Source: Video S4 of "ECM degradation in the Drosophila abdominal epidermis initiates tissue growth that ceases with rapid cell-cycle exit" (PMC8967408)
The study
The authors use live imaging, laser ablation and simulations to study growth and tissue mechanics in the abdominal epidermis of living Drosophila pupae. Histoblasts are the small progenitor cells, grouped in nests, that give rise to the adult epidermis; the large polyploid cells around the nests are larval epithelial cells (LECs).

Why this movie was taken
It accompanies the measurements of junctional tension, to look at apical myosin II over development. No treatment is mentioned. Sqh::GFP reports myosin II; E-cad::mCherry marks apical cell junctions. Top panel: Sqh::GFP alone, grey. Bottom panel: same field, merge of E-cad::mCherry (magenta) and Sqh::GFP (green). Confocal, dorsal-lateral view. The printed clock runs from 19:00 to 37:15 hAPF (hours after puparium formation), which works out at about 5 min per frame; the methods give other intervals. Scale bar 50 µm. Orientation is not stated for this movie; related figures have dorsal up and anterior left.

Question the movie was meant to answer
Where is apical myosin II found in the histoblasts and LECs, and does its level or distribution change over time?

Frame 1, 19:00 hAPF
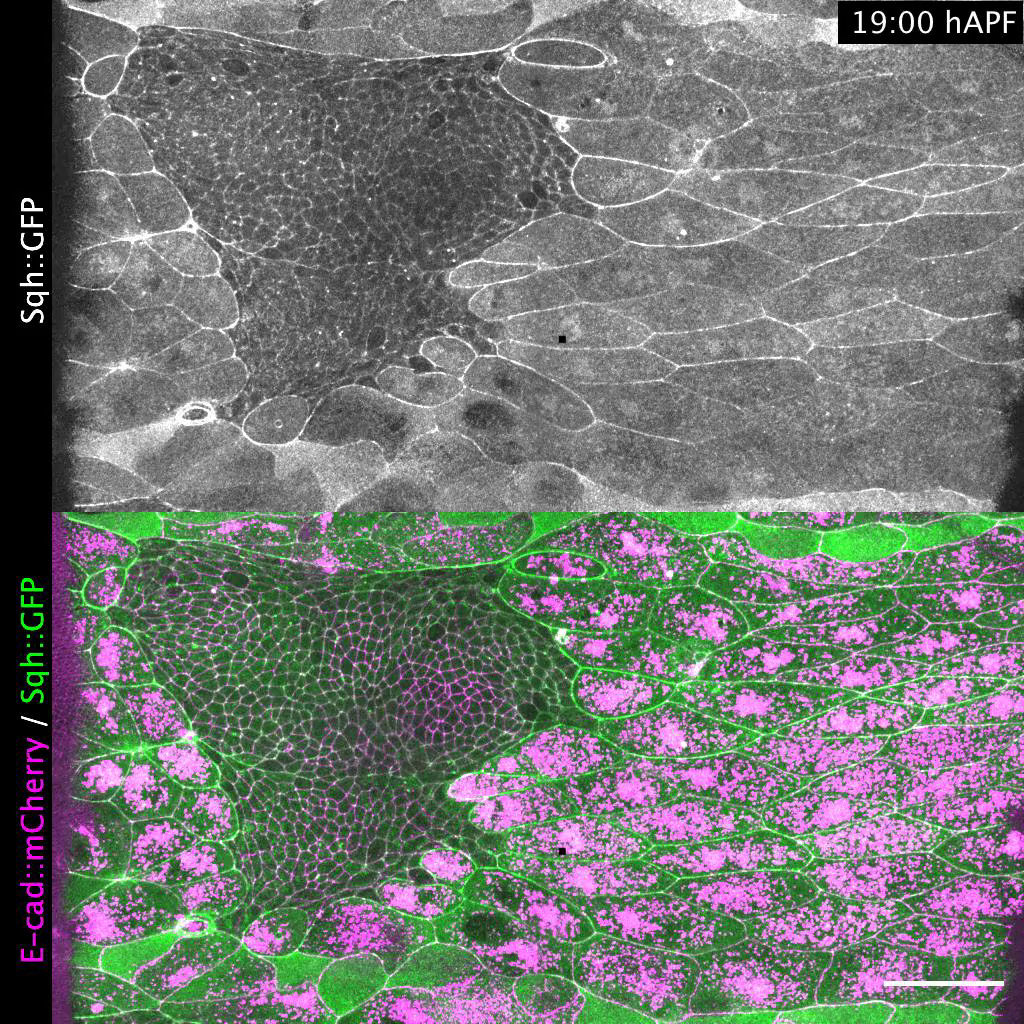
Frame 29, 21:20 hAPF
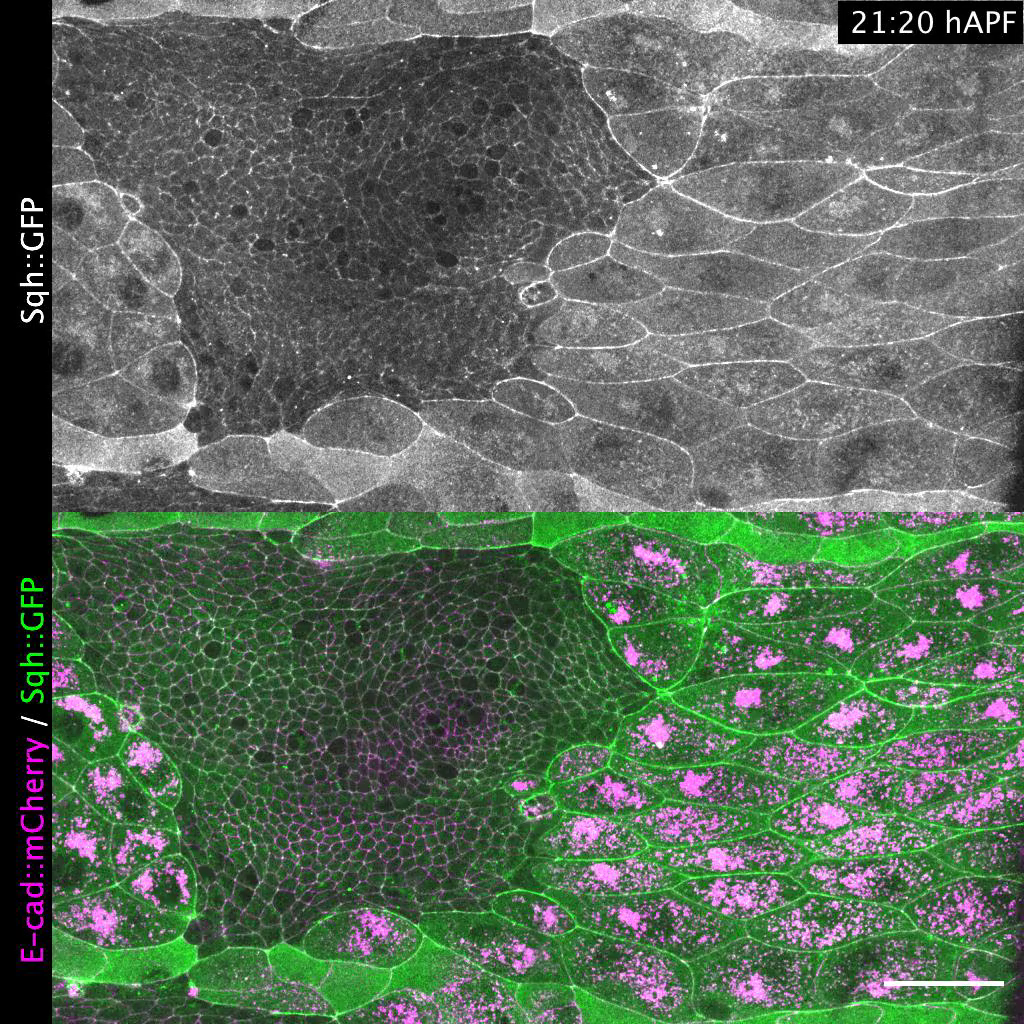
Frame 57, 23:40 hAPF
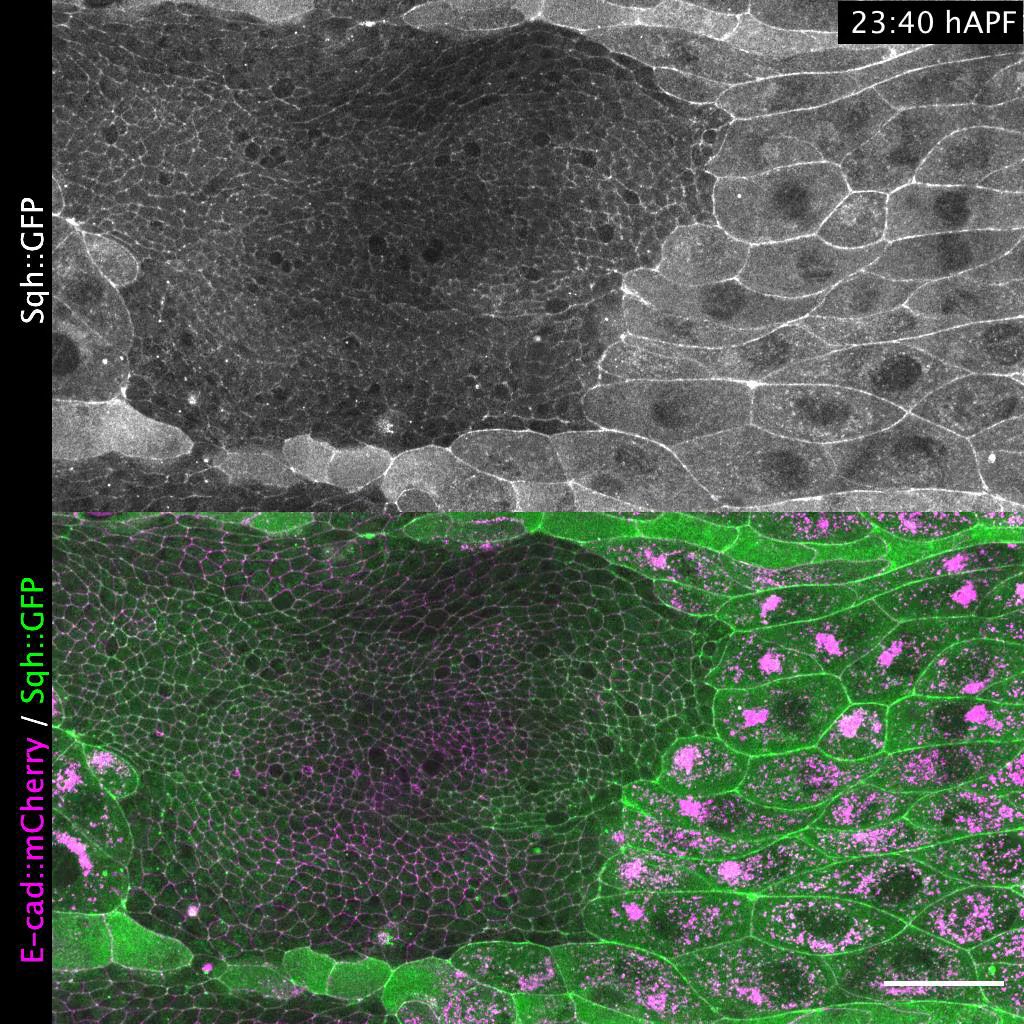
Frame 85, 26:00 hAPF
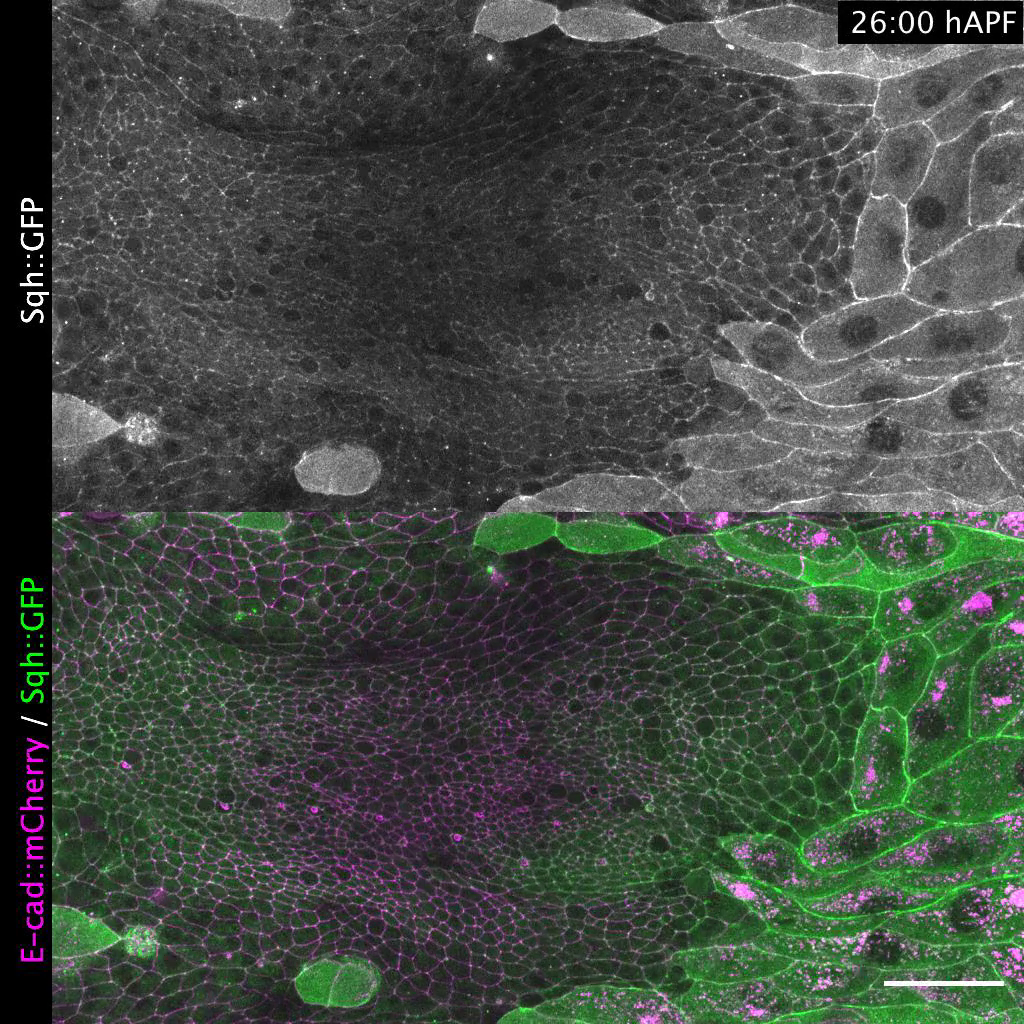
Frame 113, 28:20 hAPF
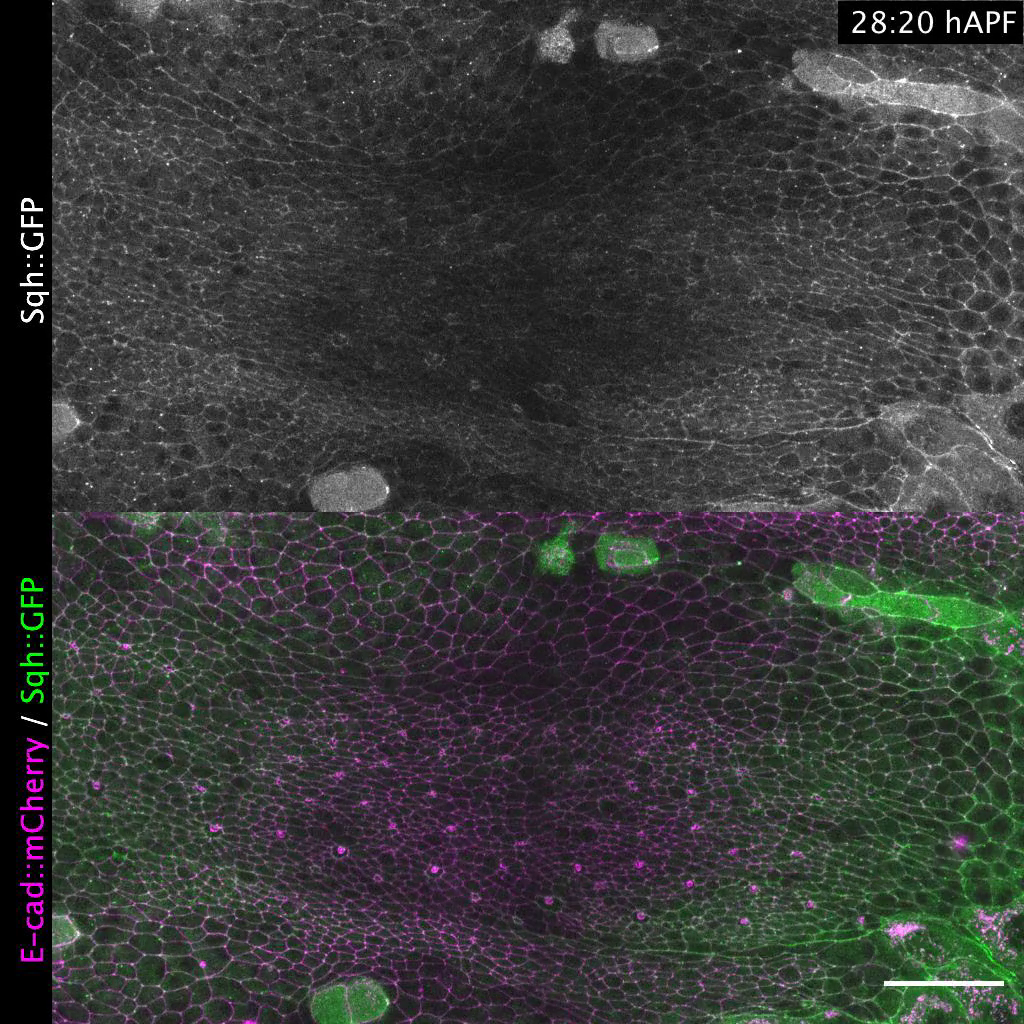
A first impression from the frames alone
LEC mCherry granules clear and gather beside the nucleus in a row-by-row pattern, not uniformly. Seen: at 19:00 the rows near one band already have granules gathered in a clump with clearer cytoplasm, while the rows beyond the notch are filled with dispersed granules. By about 21:05-22:35 the first rows hold mainly one compact clump, later beside a dark nucleus, while the other rows still have scattered granules. The clumped rows are largely replaced first, and the granular rows form the last wedge. Inference: uniform bleaching alone would not give this pattern or the redistribution, so clumping may mark a lysosomal, autophagic or trafficking transition that prepares an LEC for removal. The notes report the loss but not its spatial order or its apparent match with removal order.

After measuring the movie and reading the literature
Larval skin cells clear red granules row by row
In one fly pupa, larval skin cells facing the front part of the precursor nest lost scattered red granules sooner than cells further back, mostly keeping one clump near the nucleus; whether this marks the next cells to be removed could not be settled.

As the adult abdomen forms, large larval epithelial cells (LECs) are replaced by small histoblasts. In Video S4 the LECs are full of red granules. The first reader saw them clear row by row and suggested that clumping prepares a cell for removal.

Two limits come first. The row pattern was not reproduced in the only other movie with red E-cadherin LECs, though that test is weak. And nothing available identifies the granules, the compartments or cell death.

Within this one pupa the pattern is real. It is visible by eye. At frame 32, 10 of 10 upper cells but only 8 of 20 lower cells were nearly clear outside the clump. Granule spread began equal and diverged to 0.24 versus 0.46 (p=2e-4); a brightness-rank version was weaker and not significant at frames 32 and 44. Clearing was still faster in upper rows when starting cover was matched (0.20 versus 0.34 retained, p=0.02) and when doubtful tracks were dropped.

One part of the description is not supported. Scattered granules vanish around a clump that already exists; the clump rarely gains signal, and in two of ten upper cells it fell to a quarter or less. Inward movement is not shown, and early clipping may hide clump loss.

Whether clumping foretells removal is unsettled. Spread did not predict loss. Clump share did, with x controlled (rho -0.44, p=0.016), and within lower rows with front distance controlled (-0.53, p=0.019, n=20). It weakened for all cells with true front distance controlled (-0.31, p=0.10) and was not significant once cell area was included (-0.19, p=0.34). Shrinking cells raise the measure mechanically. Upper rows as a group were not lost earlier than lower rows; distance to the front dominates (rho 0.79).

The contrast follows antero-posterior position. The compartment-boundary cable shown in Fig 2 meets the front about 30 um behind the transition, so a strict compartment rule is not supported. Bleaching with a clipped display, and projection depth, remain serious alternatives.

The source paper's searched text, Fig 2, Fig 3 and Figure S2 do not show the granules. The nearest opened work reports endocytosis falling throughout LECs before clustered death; an AP order was not found. Needed: several pupae with en-marked compartments, a lysosome marker, z-stacks and low-dose imaging.

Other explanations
1. Clumping prepares a cell for removal (first reader). FOR: clump share at frame 32 correlates with earlier loss (rho -0.49, p=0.006); with x controlled -0.44, p=0.016; peripheral cover with x controlled 0.38, p=0.037; within lower rows, with front distance controlled, -0.53, p=0.019, n=20. AGAINST: with true front distance controlled, -0.31, p=0.10; adding cell area, -0.19, p=0.34; without doubtful tracks, -0.23, p=0.29; upper rows -0.23, p=0.55, n=10. Granule spread does not predict loss (partial rho 0.02, p=0.92). The fixed-radius clump measure is larger in small cells, and shrinking cells are near loss. Rows as a whole are not lost earlier: mean loss frame 84 vs 82, p=0.86; with front distance controlled rho -0.08, p=0.69. Many tests, automatic loss times, censored at frame 101. Open; about 15%.
2. Bleaching plus clipped display with different starting load. FOR: all rows dim; red saturation falls; authors used 5 h intervals to limit bleaching; retention correlates with starting cover (rho 0.38, p=0.04). AGAINST: the row effect persists after matching starting cover. About 18%.
3. Depth of the apical projection as the pupa curves: FOR: nuclei become visible in the same period and contrast runs parallel to body folds. AGAINST: clear and granular cells abut for hours. Needs z-stacks; about 15%.
4. Tile illumination: seam is vertical, contrast horizontal; under 3%.
Rivals can act together, so these are not exclusive.

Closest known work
Nearest opened: PMC11472926 (passages read): endocytic activity declines throughout all LECs, driving a switch from isolated to clustered apoptosis, and earlier work it cites links this to reduced junctional E-cadherin. Same tissue and trafficking theme; left as new is only the AP order of clearance of red E-cadherin granules in one pupa. PMC7132776 (opened): LEC shape, size and delamination timing vary by region; pulsed contractions in A and P compartments; no granules found in passages read. PMC3314956 (opened): regional LEC shape change and migration; no granules found. PMC13615693 (opened): Hippo and caspase timing in LECs; no granule pattern found. PMC3931630 and PMC10085801 (not opened, abstracts): red tags can be cleaved from fusions, and PMC10085801 says they can accumulate, in work on lysosomes.

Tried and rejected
First segmentation over-split LECs; one tracking run returned nothing and was repeated. Seven labels already mixed with the front, the band or neighbours were excluded; six more doubtful tracks were dropped in a sensitivity test. My first conclusion, that clumping has no relation to removal, rested on spread alone and was withdrawn after clump share and peripheral cover gave conflicting results. ECM movie profile gave no matching gradient.

